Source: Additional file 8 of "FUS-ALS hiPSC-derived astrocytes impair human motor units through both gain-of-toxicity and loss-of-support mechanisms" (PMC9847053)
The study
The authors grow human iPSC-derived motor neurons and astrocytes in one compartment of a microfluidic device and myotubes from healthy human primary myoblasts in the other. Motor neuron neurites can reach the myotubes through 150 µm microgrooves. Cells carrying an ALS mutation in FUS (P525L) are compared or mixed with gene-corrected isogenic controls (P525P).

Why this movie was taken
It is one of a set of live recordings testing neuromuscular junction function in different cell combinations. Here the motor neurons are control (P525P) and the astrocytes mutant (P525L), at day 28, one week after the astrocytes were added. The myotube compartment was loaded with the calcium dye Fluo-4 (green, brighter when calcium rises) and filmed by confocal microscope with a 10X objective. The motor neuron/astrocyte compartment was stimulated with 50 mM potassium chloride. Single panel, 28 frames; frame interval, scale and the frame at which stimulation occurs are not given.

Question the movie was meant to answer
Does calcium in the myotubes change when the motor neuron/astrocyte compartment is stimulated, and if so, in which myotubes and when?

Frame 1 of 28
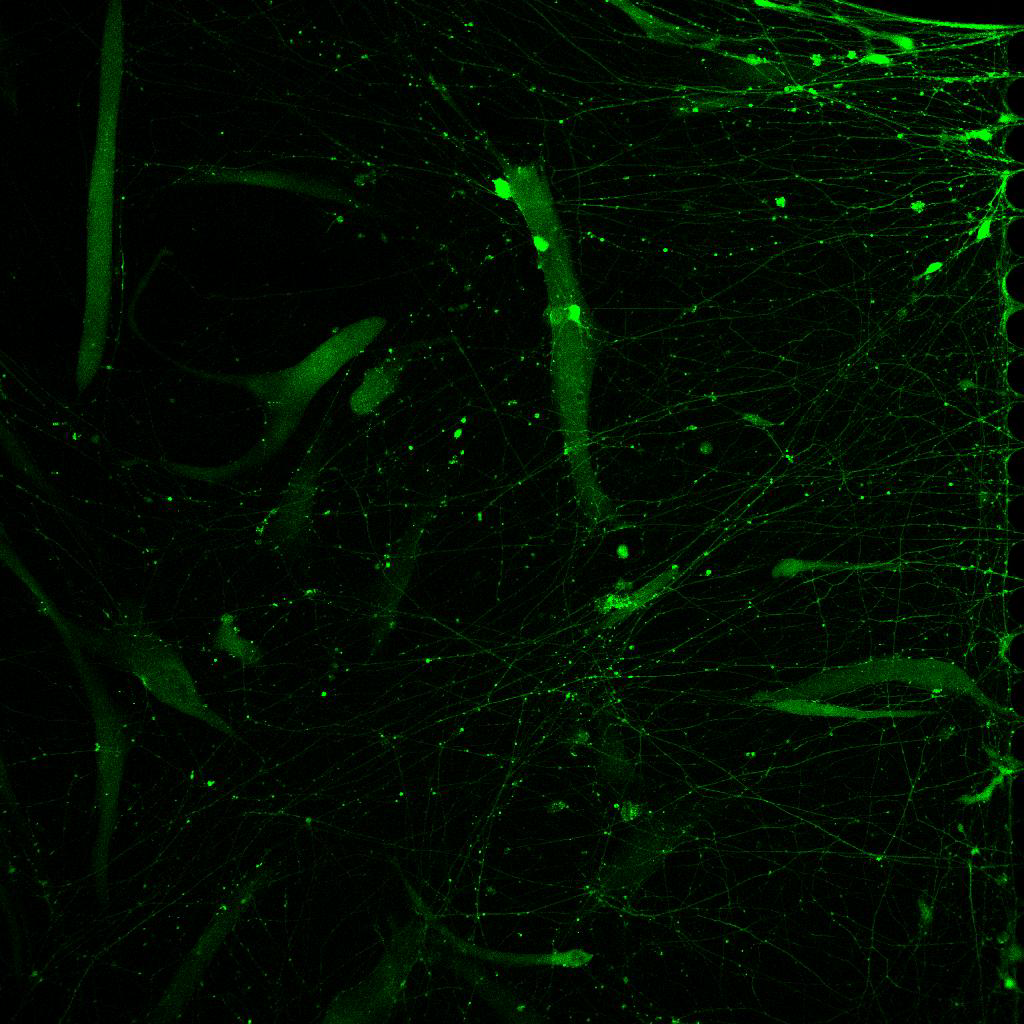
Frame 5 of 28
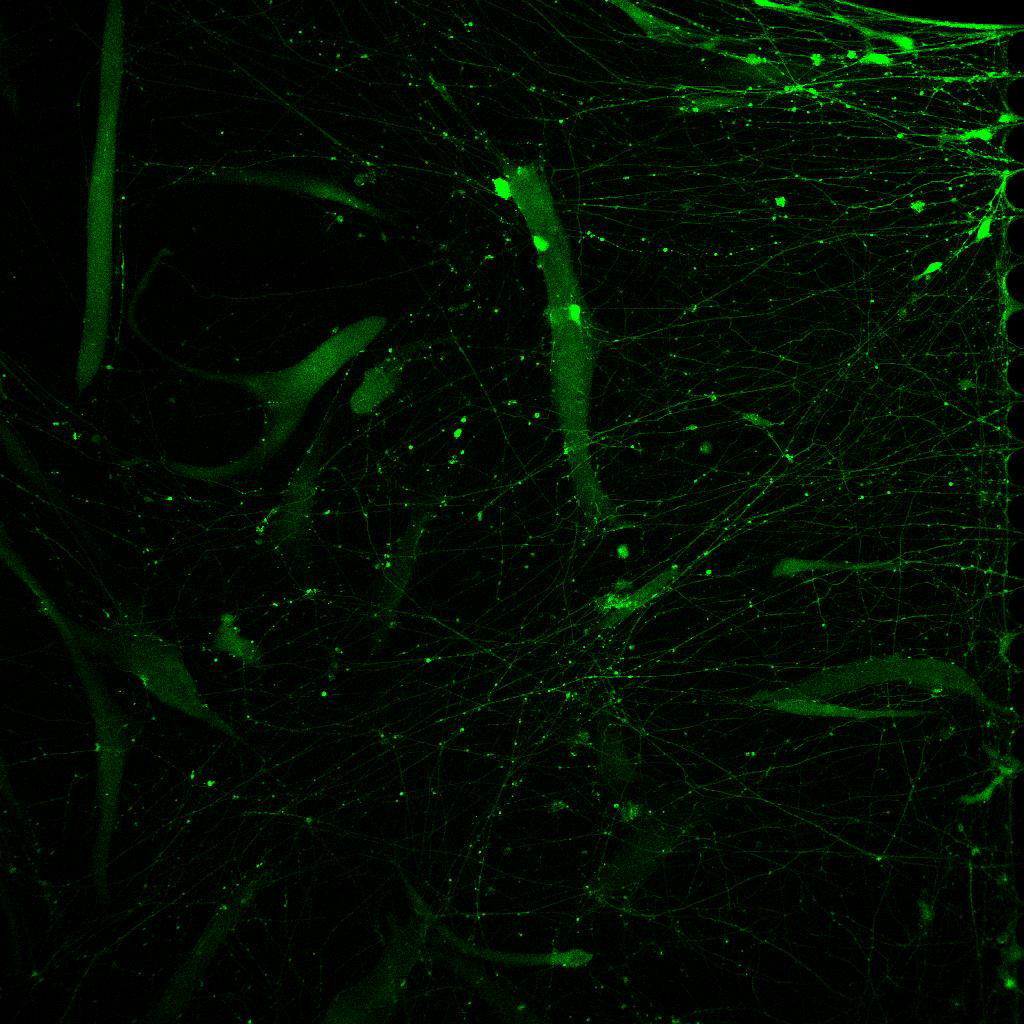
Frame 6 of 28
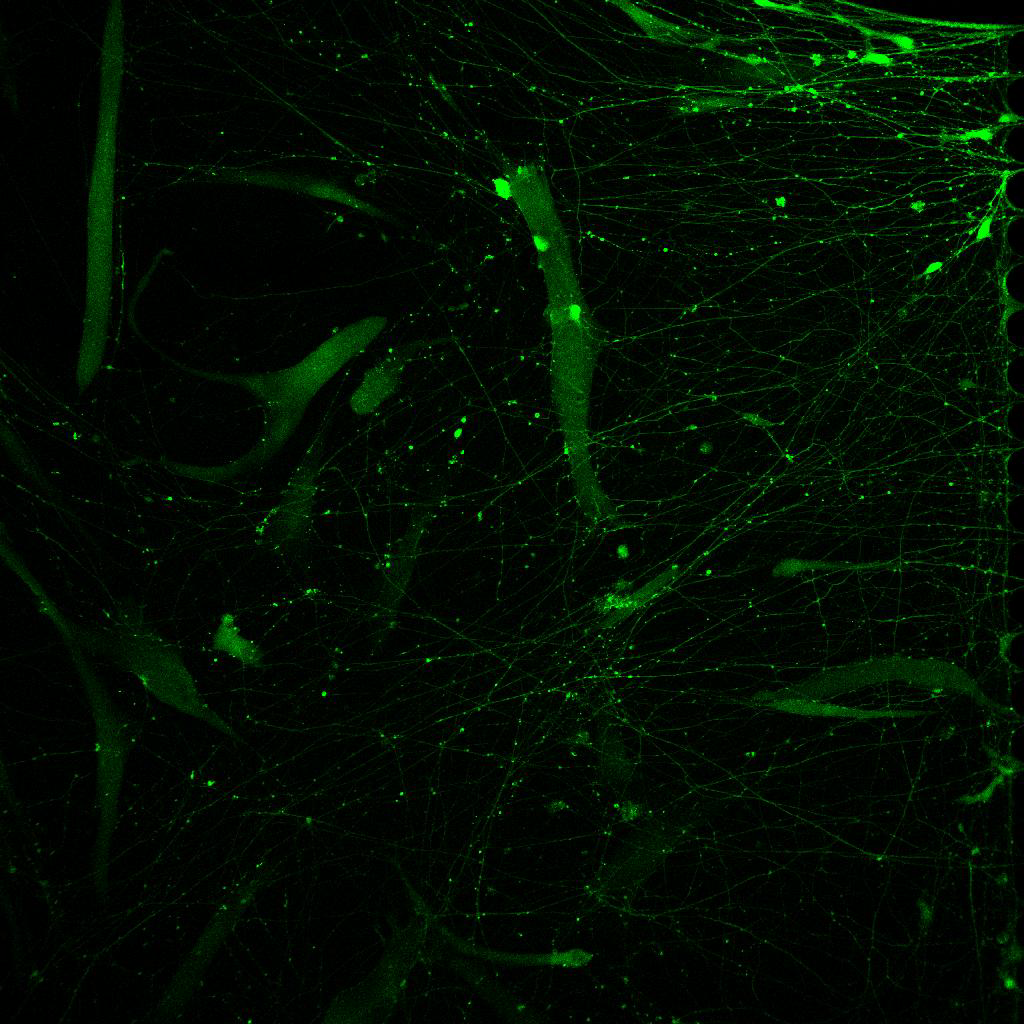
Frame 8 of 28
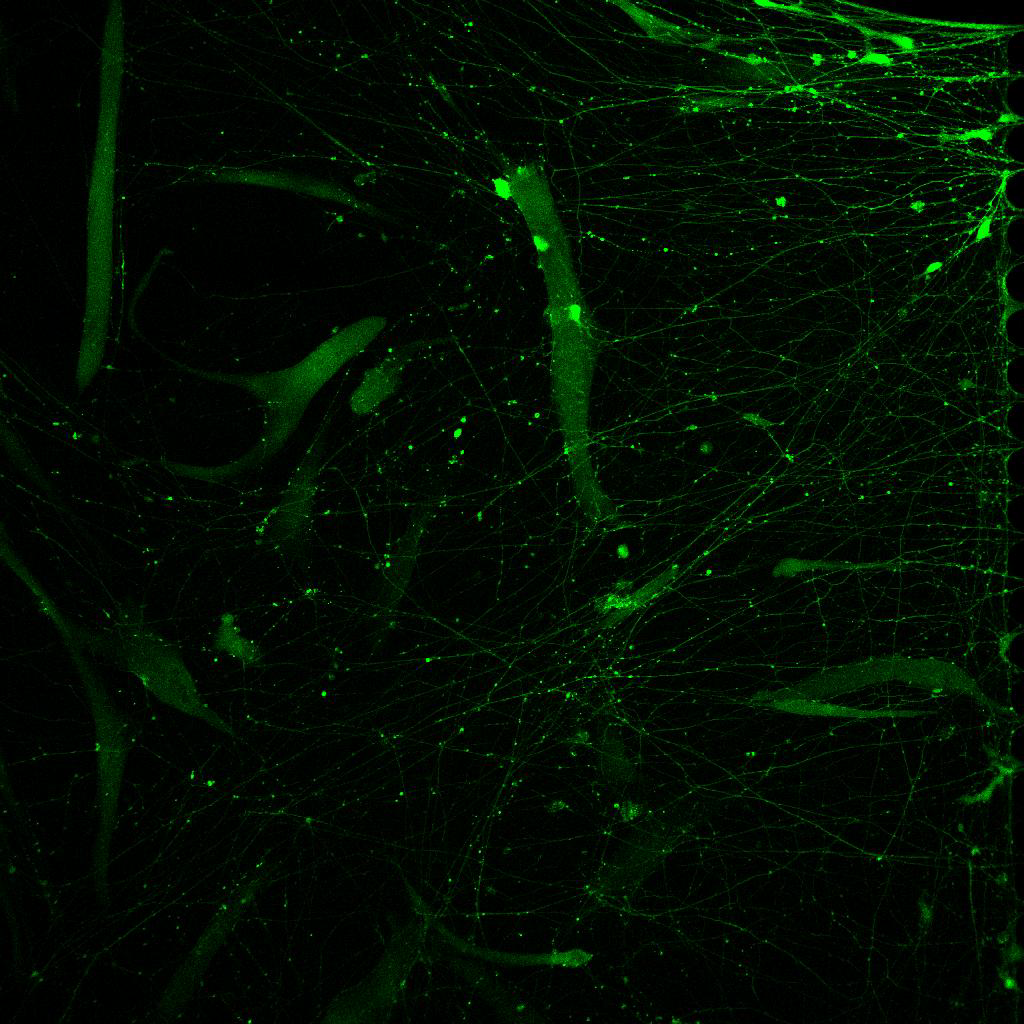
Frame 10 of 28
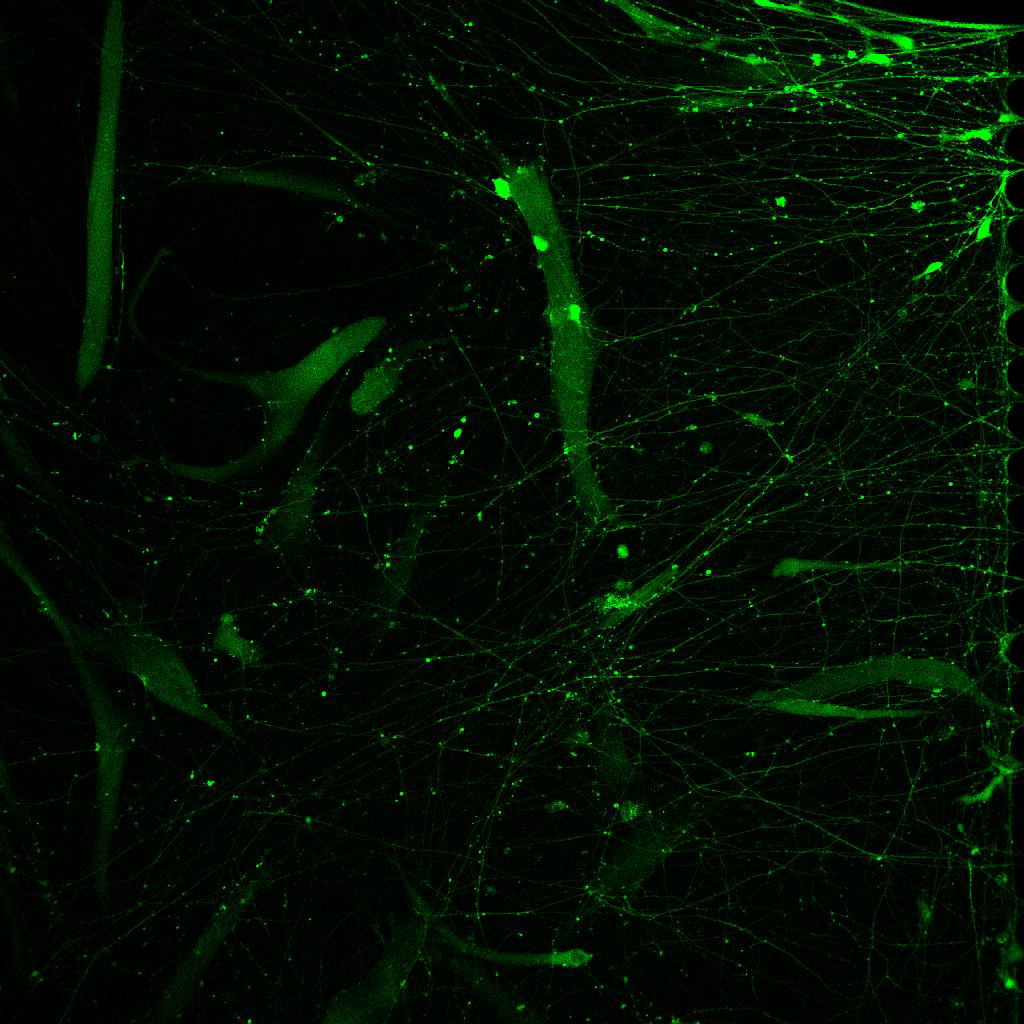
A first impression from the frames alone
The same end of one myotube releases calcium twice, with the rise appearing further along the first time. Seen: the middle of the cell is already bright and fading in frames 1-5. The end facing the central myotube roughly doubles at frames 4-6, the middle peaks at frames 7-8, and both have decayed by about frame 14. The same end nearly doubles again at frame 28. Crossing neurites keep their place. Established: calcium-induced release can recruit neighbouring sarcoplasmic reticulum, and SERCA clears calcium more slowly than it is released. Inference: the myotube has a fixed trigger zone, either a synaptic contact or a leaky release site. The silent interval of more than twenty frames could reflect store refilling. The weak rise between the two segments leaves two separate sites possible.

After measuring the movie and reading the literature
Muscle cell lights up in two separate zones
In what looks like one slender cultured human muscle cell, calcium rises slowly in two separate zones instead of along the whole cell at once, and each zone was seen active twice in the same place; the cause and any link to nerve stimulation are untested.

What cannot be tested comes first. The movie has no drug, stimulus mark, membrane stain or known frame interval, so the cause is open.

What is seen, in one cell. The slender upper myotube has two calcium zones. The end facing the central myotube jumps to 2.4 times rest at frame 4, decays by frame 10, stays flat, and jumps to 2.6 at frame 28. The middle is at 3.3 and falling in frame 1, peaks at 4.0 in frame 8, and is near rest by frame 14. Each zone returns to the same place (map correlations 0.94 and 0.95), against small residuals in quiet frames. Drift is at most half a pixel; a probable focus shift from frame 5 is too late and too small. The first reader's description holds, with one addition: the middle also was active twice.

How unusual it is. By one five-segment measure, this cell's parts are poorly correlated (lowest 0.10) and peak at different frames. Two other myotubes in the movie, and 11 of 12 responding cells in five other movies, rise within one frame along their length. The twelfth, in the direct-potassium control, has one bright zone that travels, perhaps during contracture. So two recurring zones are one cell, not a property of the condition.

What it may mean. A propagated depolarisation lifts calcium through a myotube in under 25 ms. Slow spread over frames fits local release better, as in myotube waves from specific sites. Yet no front crosses the strip between the zones, which is bright at rest but stays dark at frames 4-6. The end-then-middle order is one sequence out of one testable, and the first middle event shows no sign of an earlier end event. A single trigger zone is not established; nor is store refilling.

Two cells? The outline and axis continue through the gap, but overlap in depth cannot be excluded; about 25%.

Nerve-driven? Mixed. Blocks of neurites above 5% go from 14 of 217 at frame 4 to 64 and 82 at frames 5 and 6, mostly after the end zone. But a strand near the cell starts at frame 3-4, about when the end zone fires, reaching the cell by frame 6-7. This went against my first draft. At frame 28 the strand is silent, and the middle was active at frame 1, before any culture-wide neurite rise, so stimulation cannot explain every event.

Print. The paper shows one curve per condition and no local myotube events; supplement legends on myotubes add nothing. Site-specific myotube waves are known; this is a single new instance, of modest interest.

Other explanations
1. Two or three thin myotubes, end to end or overlapping in z, firing separately (about 25%). For: near-zero gap, different times, lowest segment correlation 0.10, middle peak on the dim left taper of the resting cell. Against: smooth outline and axis; the end rise stops inside a bright resting segment, which needs a third silent cell. Not excluded without a membrane stain.
2. Nerve- or KCl-evoked local response at the end zone (about 18%). For: f4 is near the expected stimulus (arrow about 5 s in Fig. 6J, a check, if 60 s); the nearby strand starts at f3-4; neurite blocks above 1.05 go 11, 14, 64, 82 of 217 at f3-6, so stimulation probably arrived at about f4-5. Against: most neurite blocks rise after the end zone; the strand reaches the cell at f6-7; the middle was already active at f1; at f28 the strand is silent and blocks with a step over 0.05 are only 7 of 217.
3. Focus, movement or display artefact (about 2%). Against: drift at most 0.5 px, independent zone timing.
4. End zone recruiting the middle by calcium-induced release (first reader): a subset of the best reading; 1 of 1 testable sequence fits, gap and the f1 event do not help; about 20% within the 55%.

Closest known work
Nearest: PMC2902508 (opened). 1B5 myotubes expressing frog beta-RyR: caffeine gives waves from specific sites, 15-72 um/s; release in alpha-RyR cells is uniform. Same: slow site-specific release in a myotube. Differs: transfected RyR-deficient line, caffeine-driven, no nerve. What is left as new: two separated zones in one apparent human myotube of a nerve-muscle assay, 1 cell.
PMC5593883 (opened): C2C12; light-evoked rise is whole-cell in under 25 ms, uncaged calcium stays within 20 um. Same: distinguishes local from propagated. Differs: driven by light.
PMC3156641 (opened) and PMC9286833 (opened): receptor review, and Yoda1-evoked oscillations in mouse myotubes; no fixed zones in passages read.
PMC5095645 and PMC3534077 (opened): activity of cultured myotubes; no two-zone release in passages read.

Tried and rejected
Focus or drift: rejected. 'Neurites rise only after the end zone' (my earlier claim): dropped, because the strand near the cell starts at f3-4. 'Two other cells in this movie show zones': dropped; they rise within one frame by the five-segment metric. Two-cell offset test: no offset, but blind to overlap in z. Low segment correlations in MOESM9 cells A and B (0.39, 0.60) look like neurite signal in the mask (mapped for A only). Ten literature searches gave no identical report; open titles and abstracts only.

